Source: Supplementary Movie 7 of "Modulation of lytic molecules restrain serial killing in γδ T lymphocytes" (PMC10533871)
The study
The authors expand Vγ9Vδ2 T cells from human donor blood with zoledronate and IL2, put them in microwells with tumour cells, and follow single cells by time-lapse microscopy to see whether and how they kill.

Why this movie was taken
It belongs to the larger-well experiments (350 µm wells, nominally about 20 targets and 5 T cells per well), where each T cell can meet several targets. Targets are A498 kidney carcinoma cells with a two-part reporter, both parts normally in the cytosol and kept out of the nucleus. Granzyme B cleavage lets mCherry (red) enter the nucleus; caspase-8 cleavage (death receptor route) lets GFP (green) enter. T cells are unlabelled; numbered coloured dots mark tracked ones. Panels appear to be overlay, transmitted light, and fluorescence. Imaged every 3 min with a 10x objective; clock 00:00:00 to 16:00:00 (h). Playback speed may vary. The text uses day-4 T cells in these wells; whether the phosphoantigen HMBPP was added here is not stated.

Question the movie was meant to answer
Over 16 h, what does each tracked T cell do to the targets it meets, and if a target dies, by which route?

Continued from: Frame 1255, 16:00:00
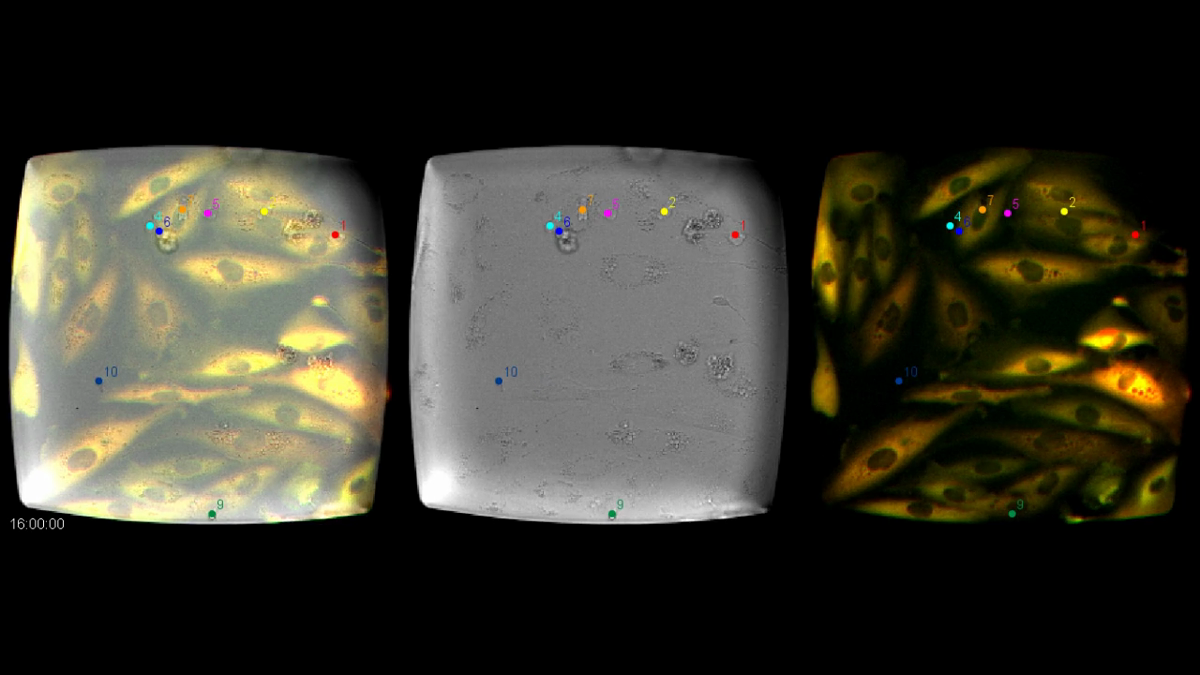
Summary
Vγ9Vδ2 T cells crawl among A498 targets and can kill by two routes: granzyme B delivered through perforin, or death receptor ligands acting through caspase-8. Granzyme B acted early. mCherry entered the nuclei of A (00:12), B (00:33), C (00:39) and D (by 01:06), and each cell collapsed within minutes to about a quarter of an hour. E died more slowly: its nuclear GFP crept up before 03:09, was clear by 03:18 to 03:24, and E collapsed by 04:24 with T cell 1 attached. Corpses kept their soluble reporter for about 3 hours (B), 7 (E), 8 (C), 11 (D) and over 12 (A), then became ghosts, as in secondary lysis.

After E, no target showed selective nuclear reporter entry. T cells 3 and 8 blebbed and stopped moving at about 03:21 to 03:27, so they probably died. T cells 9 and 10 patrolled, while 1 and 4 stayed at corpses for hours. At least six rounded targets divided, including F and G. Both reporters filled the nucleus equally while the cell was still spread, as at nuclear envelope breakdown, in the five measured. T cells divided too: 4 into 4 and 5 (03:18 to 03:21), 1 into 1 and 2 (12:48), then 5 and 4 again (15:15 to 15:33).

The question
The movie answers this partly. It is clear on route for A to E: granzyme B for A to D (00:12 to 01:09) and caspase-8 for E, in line with the movie's own labels. T cell 1 probably killed E, and 8 probably killed C then D. T cells 4 and 10 were both at A and B; the authors' caption credits them jointly, but the frames cannot say which delivered the hit. For T cells 2, 3, 5, 6, 7 and 9, I saw no contact followed by a clear hit. T cell 10 spared everything else it touched. Packed cytosol hides nuclei after rounding, and contact does not prove a synapse. Weak protease activity below detection cannot be excluded.

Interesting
1. Granzyme B hits cluster in the first 70 minutes, yet contacts continue for 15 hours. Part of the reason is visible: the double killer, 8, probably died some two hours after its second kill. Others survived and still stopped, perhaps short of granules, desensitised, or left with less sensitive targets. The burst and the loss of 8 are clear in this well; the cause of either is a guess. Adding fresh T cells or HMBPP late, with degranulation and T cell viability imaging, would separate these.

2. T cells 1 and 4, both at killed targets, divided, and 4's daughters divided again about 12 hours later, whereas rovers 9 and 10 showed no division. Sustained engagement might favour proliferation. The divisions are well supported; the link to engagement is low confidence, with so few cells and IL2-driven growth expected. Calcium and cell-cycle reporters across many wells could test it.

3. T cell 1 held E in a dark pocket for about two hours before clear nuclear GFP, then stayed at the corpse for over eight. In NK cells, caspase-8 builds slowly over repeated brief contacts (PMC5216932); here one long contact came first. The pocket may concentrate FasL or TRAIL, and persistent adhesion may delay serial killing. Confidence is moderate for the timing, low for the mechanism. Confocal imaging with ligand or LFA-1 blockade would test both.

